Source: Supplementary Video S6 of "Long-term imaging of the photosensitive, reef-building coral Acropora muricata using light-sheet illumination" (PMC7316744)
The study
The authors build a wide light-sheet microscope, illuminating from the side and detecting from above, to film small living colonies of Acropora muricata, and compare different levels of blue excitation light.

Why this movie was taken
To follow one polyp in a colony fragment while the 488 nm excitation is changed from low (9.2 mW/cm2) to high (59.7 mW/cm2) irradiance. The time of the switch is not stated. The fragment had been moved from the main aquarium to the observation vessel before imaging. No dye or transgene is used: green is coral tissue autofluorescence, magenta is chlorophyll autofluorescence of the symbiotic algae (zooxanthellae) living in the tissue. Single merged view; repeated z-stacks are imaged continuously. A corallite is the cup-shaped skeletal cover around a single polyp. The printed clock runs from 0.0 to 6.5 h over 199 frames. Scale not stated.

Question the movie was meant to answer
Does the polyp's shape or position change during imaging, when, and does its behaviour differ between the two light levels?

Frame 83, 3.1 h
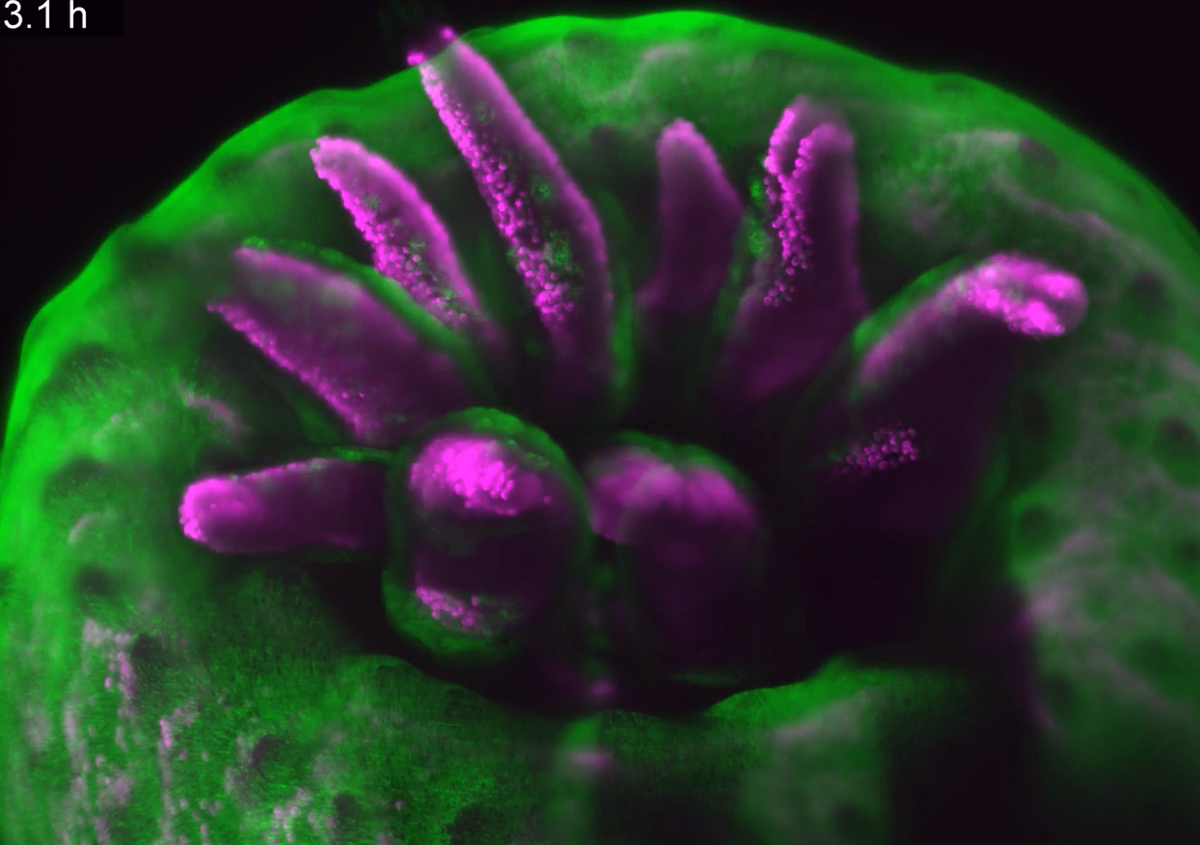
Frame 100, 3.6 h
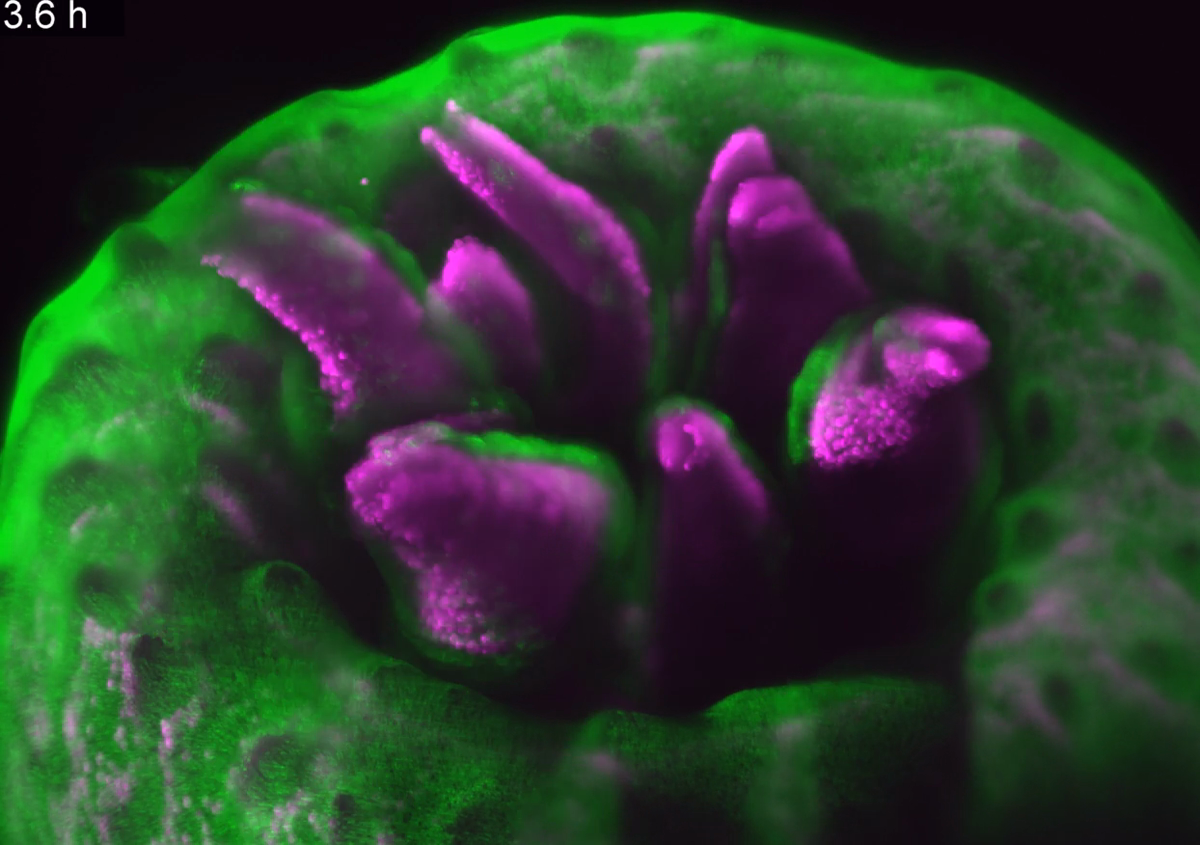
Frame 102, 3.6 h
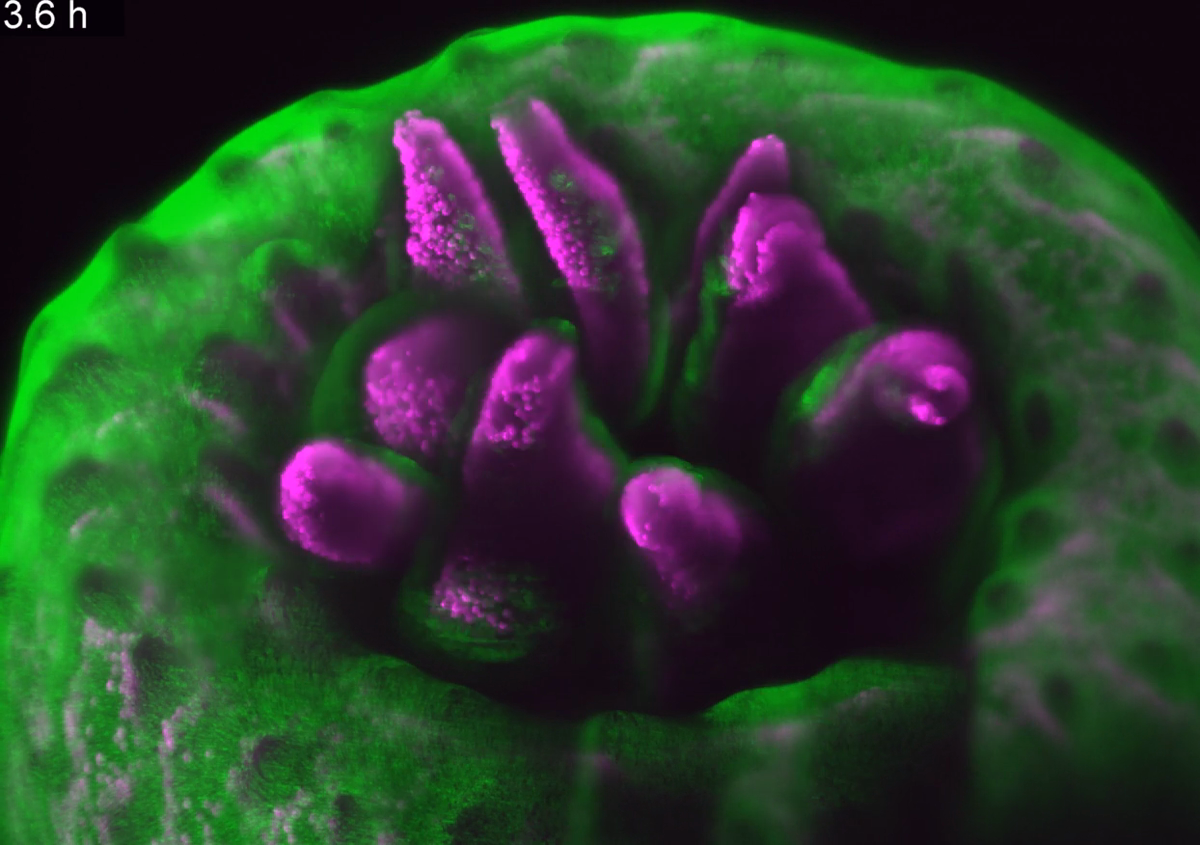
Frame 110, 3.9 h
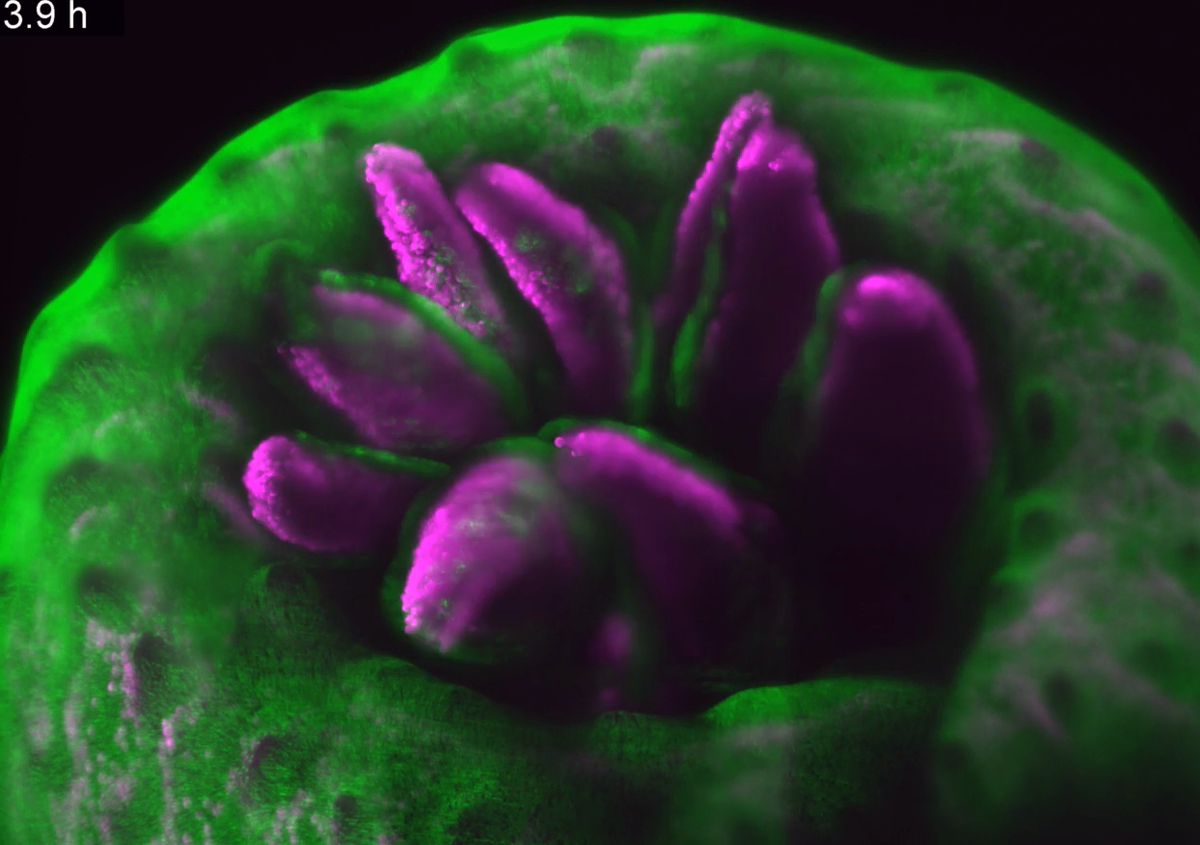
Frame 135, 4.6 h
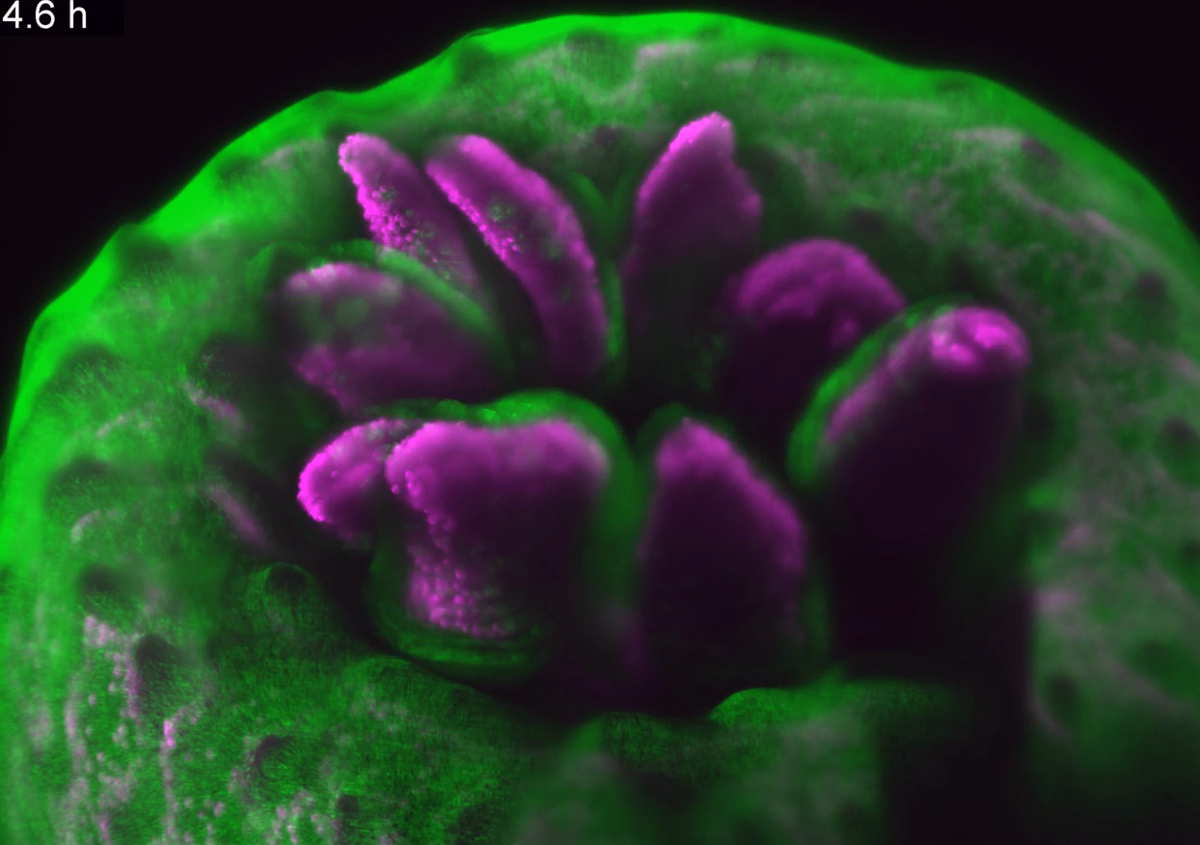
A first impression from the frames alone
Tentacle reach may ratchet down gradually from about 3.1 h, just after the acquisition change, and not begin at 5.1 h. The longest far tentacle passes beyond the rim at 3.0-3.1 h. After later contractions it appears to recover to a somewhat shorter maximum (3.6, 3.8, 4.5 h), with partial rebounds at 4.0 and 4.6 h, before staying blunt from 5.1 h. Single-tentacle contractions also look more frequent from frame 85. Stacks become faster at about 3.0 h; shorter exposures would be one way to compensate for stronger excitation. This makes 3.0 h a candidate switch with a slow, cumulative response, changing the earlier view that the lasting change came about two hours after any visible step. The reach trend is a rough reading, the switch time is inference, and contractions already occurred at 2.2-2.8 h.

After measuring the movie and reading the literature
Coral tentacles shorten once blue light is raised
After the blue imaging light is raised at about 3 hours, all six measured sectors of one coral polyp's tentacle crown end up with less reach, most of the overall loss coming within about half an hour, which is the retraction the authors already plot.

The polyp rises out of its cup under weak blue light, spreads widest at about 2.5 h, then loses reach. The first reader suggested that the loss starts near 3 h and not at 5.1 h, and guessed that the light was raised at 3 h. The guess is right, and the authors had already plotted the result.

The switch. Stacks speed up between frames 80 and 81, at 2.97 h, and brightness steps at frame 81. Fig. 3B shows this same polyp, Low to 3 h and High from 3.5 h.

The decline. From segmented algal fluorescence, mean crown area fell from 3.76 at 2.35-2.65 h to 3.18 just after the switch, 2.63 by 3.5-4 h and 2.36 at the end; 4 of 4 thresholds agree. The steep part ends at 3.50 h (95% 3.35-3.65). All 6 of 6 sectors finish with lower median reach, at 0.70-0.92 of the pre-switch value. The authors' curve falls from about 0.9 at 3 h to 0.45 at 5 h.

What went against the reading. Reach was already falling before the switch. The later slope is steeper, but the difference is only modestly supported (95% -1.94 to -0.14), and the old trend nearly predicts the value at 3.25 h; by 3.5 h the data lie clearly below it. Contractions are not shown to be more frequent: 14 v 19 in equal windows, p=0.49. The loss is not a smooth ratchet: 4 of 6 sectors step down at 3.3-3.6 h and 2 of 6 at 4.8-5.05 h, three of these fits being weak. Only 1 of 6 sectors truly keeps its maximum until then. Contractions are rarer after 5.1 h, so the earlier view had seen something real, but late.

Cause. Strong light is the best explanation, but it rests on comparison between polyps. Three low-light polyps stay expanded (Fig. S3). In the low-light movie S7, four tips marked by eye keep 0.87-1.04 of their reach, so some blunting occurs without strong light. Polyps switched from high to low also drift down (Fig. S2). Part of the early fall is probably relaxation after a peak. Cumulative dose and mechanism are untested.

Limits. One polyp, flat projection, tallest tentacle clipped at the peak, no laser log. Symbiotic Aiptasia also contracts in strong light.

Verdict: real, and the main result of Fig. 3B. Only finer timing in one animal is added.

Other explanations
1. Relaxation after an overshoot peak at 2.5 h. For: pre-switch fall; extrapolated trend nearly meets the data at 3.25 h (3.19 v 3.06); Fig. S2 drift. Against: observed 2.59 v 3.04 at 3.5 h; low-light plateau of about 0.85-0.95 (Fig. S3); fall to about 0.45 in Fig. 3B. Contributes 45%; sole cause 15%.
2. Lasting change begins only at 5.1 h. For: 2 of 6 sectors step at 4.78 and 5.05 h; contractions become rarer after 5.1 h. Against: break at 3.50 h, 95% 3.35-3.65. 3% as sole onset.
3. Segmentation or display artefact. For: real display step at frame 81. Against: 4 of 4 thresholds agree, shortening visible by eye. 2%.
4. Bending toward the viewer rather than shortening. Not testable in this projection; part contribution 40%.
5. The movie is S7. Excluded: S7 shows another polyp, 130 frames; Fig. 3B shows this one.

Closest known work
PMC7316744 (source; opened): same polyp, same switch, same decline at 30 min steps. It also cites earlier reports of corals retracting tentacles in high light (those references not opened). Left as new: only the finer timing in one polyp.
PMC10587101 (Aiptasia; opened passages): symbiotic anemones contract within the first minute of excess light. Same: contraction to strong light in a symbiotic polyp. Differs: species, speed, whole body.
PMC7287070 (Euphyllia polyp contraction by GLWamides) and PMC3089635 (diel polyp contraction in Favia): abstract openings only, not opened; different trigger.

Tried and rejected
My earlier statement that two sectors held near-normal reach for two hours: withdrawn, only 1 of 6 does. Top-most algal pixel as reach: clipped at 2.4-2.65 h. Crown area before frame 58: rim algae segmented, discarded. Raw contraction counts: cadence bias, recounted. Two-knot fits: almost no gain. S3, S5 and S10 as controls: too short or without the step. Automatic segmentation of S7: not attempted (algae everywhere); 4 tips read from a pixel grid by eye.

